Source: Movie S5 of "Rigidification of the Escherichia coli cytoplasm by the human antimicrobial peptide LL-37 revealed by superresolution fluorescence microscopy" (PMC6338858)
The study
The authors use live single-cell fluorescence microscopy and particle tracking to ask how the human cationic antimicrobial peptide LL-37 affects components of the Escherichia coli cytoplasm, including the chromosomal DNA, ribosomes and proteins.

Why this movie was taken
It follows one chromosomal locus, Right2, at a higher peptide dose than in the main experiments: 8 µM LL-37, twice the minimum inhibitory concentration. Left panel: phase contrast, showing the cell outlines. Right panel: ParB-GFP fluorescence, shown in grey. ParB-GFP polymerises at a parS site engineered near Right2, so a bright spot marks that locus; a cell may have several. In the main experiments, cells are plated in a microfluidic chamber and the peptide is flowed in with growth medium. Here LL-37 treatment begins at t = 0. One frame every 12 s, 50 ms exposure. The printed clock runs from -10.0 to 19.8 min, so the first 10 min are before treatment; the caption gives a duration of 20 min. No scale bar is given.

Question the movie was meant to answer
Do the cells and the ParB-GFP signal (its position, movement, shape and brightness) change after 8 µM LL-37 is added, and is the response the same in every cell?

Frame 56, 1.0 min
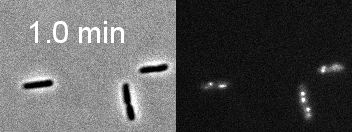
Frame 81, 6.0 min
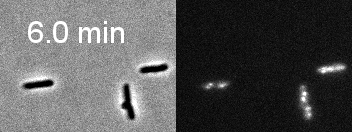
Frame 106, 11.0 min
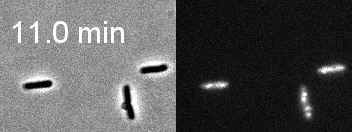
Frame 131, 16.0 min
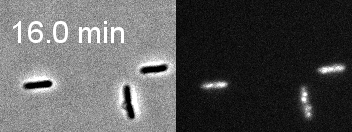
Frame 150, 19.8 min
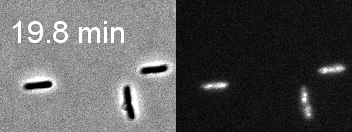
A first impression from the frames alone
Two response forms at the same dose: gradual brightening with foci kept, or abrupt brightening with foci lost. The constricted cell brightens gradually from about 1 min, keeps resolvable foci in order to 19.8 min, and its foci nearly stop moving from about 7 min. The other two switch abruptly and lose separate foci. Speed of entry may decide the outcome: slow leakage at a septal site could let peptide stiffen the nucleoid and lock ParB onto parS before a larger breach, whereas sudden entry could strip ParB first (inference). The background does not mention two modes. With three cells, cell-cycle stage cannot be separated from chance.

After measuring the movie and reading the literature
Slow versus sudden brightening when peptide enters bacteria
In a movie of three E. coli cells given a high dose of the human peptide LL-37, two cells brightened within one 12-second frame and one dividing cell brightened over about two minutes, but the apparent loss of chromosome-marker spots in the fast cells is mostly what added glow would produce or began earlier, so nothing here shows that speed of entry decides whether spots survive.

What cannot be tested comes first. The movie has three cells, one of them constricted, and no dye for membrane breach or peptide. Whether speed of entry or cell-cycle stage decides the fate of the chromosome-marker spots cannot be answered here, and the tests I could run went against the proposed mechanism or did not decide.

What is seen: LL-37 is followed by brightening of ParB-GFP in all three cells at different times. Two of three brighten within one 12 s frame, at 3.4 and 7.2 min, by more than ten times their usual frame-to-frame variation. The third, constricted cell has no step and rises over about two minutes, to 50% at 1.8 min and 90% at 2.6 min. Its constriction starts first, although all regions reach half-rise together, and a bulge appears there at about 4 min.

The spot outcome is not a clean either/or. Late punctateness of the six half-cells runs from 1.30 to 1.92; the dividing cell's upper half is highest, but its lower half (1.68) lies among the 'lost' cells. Adding smooth haze alone to the images before brightening predicts the fall in contrast within 0.12 in five of six half-cells, so no stripping of ParB need occur at that moment; the sixth, the upper cell's right half, gained structure that haze does not explain. That half had already lost its spots at about -2.6 min, before any peptide.

Results against my own reading: the best preserved half is also the most clipped by saturation, so its true advantage is underestimated; some spots fade further after brightening, and one fitted focus falls from about 2000 to 750 units, as ParB release would predict; released ParB-GFP would itself look like haze. With haze filtered out, motion falls to near the floor from about 4, 8 and 5.4 min in the upper, isolated and dividing cells, but the measure is too weak to order stiffening and breach. Movie S1, one cell at half the dose, keeps its spots while GFP rises with Sytox entry; it shows neither a clear step nor a failure of the idea.

The simplest reading, inferred, is one event, membrane breach, differing in time and speed. LL-37 is known to attack septating cells first and to spread from the septum over minutes (PMC5509375), and tagged peptide enters in asynchronous jumps (PMC6298785). The source paper already reports spots kept in some cells and dissolved in others at 8 µM. What is left as new is a small detail: gradual ParB-GFP brightening in one constricted cell and one-frame brightening in two others.

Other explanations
(1) First reader: slow entry stiffens the nucleoid and locks ParB, sudden entry strips it. FOR: the best kept foci are in the slow cell (1 half of 1 cell). AGAINST: no stripping at the step is needed in the isolated cell, and the upper cell's right foci were lost before peptide. Order of freezing does not decide: pattern change after the rise in the dividing cell is small (0.06 at 1.2 min, 0.03 at 4.0 min) and that cell also deforms. About 8%.
(2) Starting brightness, replication state or focus: FOR: the dividing upper half began with the brightest foci (11.5 saturated pixels per frame against 0.7-2.7 in other halves) and so survives haze best. AGAINST: its pre-treatment punctateness (2.93) was no higher than the others' (2.58-3.59). About 50% as a contributor.
(3) ParB-GFP released by LL-37, the authors' view: FOR: post-brightening fading in some half-cells. AGAINST: total GFP rises and does not merely redistribute; the haze test does not need it at the step. It cannot be excluded, since released ParB-GFP is itself haze. About 35% as a contributor.
(4) Display, drift or splicing artefact: under 5% for the steps; saturation is real and affects focus amplitudes.

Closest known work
Nearest: PMC6338858 (source, opened): same punctal/dissolved split at 8 µM. PMC5509375 (opened, keyword passages): LL-37 preferentially attacks septating cells and Rh-LL-37 gradually spreads from the septum through the periplasm over 5-10 min; same septal gradual entry, but no ParB foci. PMC6298785 (opened, keyword passages): abrupt, asynchronous peptide jumps in 383 cells over about 30 min, likelier late in the cycle. PMC11774018 (opened, keyword passages): faster action on large dividing cells, septum-focused binding. PMC13420454 (opened, keyword passages): LL-37 in the abrupt class; no ParB foci. PMC6737244 (opened, keyword passages): another cathelicidin, blebs where the wall turns over. LEFT AS NEW: only that ParB-GFP itself brightened gradually in 1 constricted cell and in one frame in 2 others.

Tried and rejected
Nearest-peak tracks: merge once haze rises. Two-Gaussian fit: 1 focus usable, the other hits its width limit. Single-frame difference-of-Gaussians amplitude: noise-driven. Peak counts: failed in two isolated-left windows (67, 81 peaks). First S1 mask included the timestamp, redone. Haze-inflated correlation replaced by band-passed version, which weakened my earlier claim that motion in the dividing cell clearly continued until 7 min; withdrawn. My earlier claim that S1 shows a one-frame step is also withdrawn (2.5 SD). Phase area: threshold drifts before treatment. A -2.4 min flash and -1.8 min dip in the dividing cell alone are unexplained.

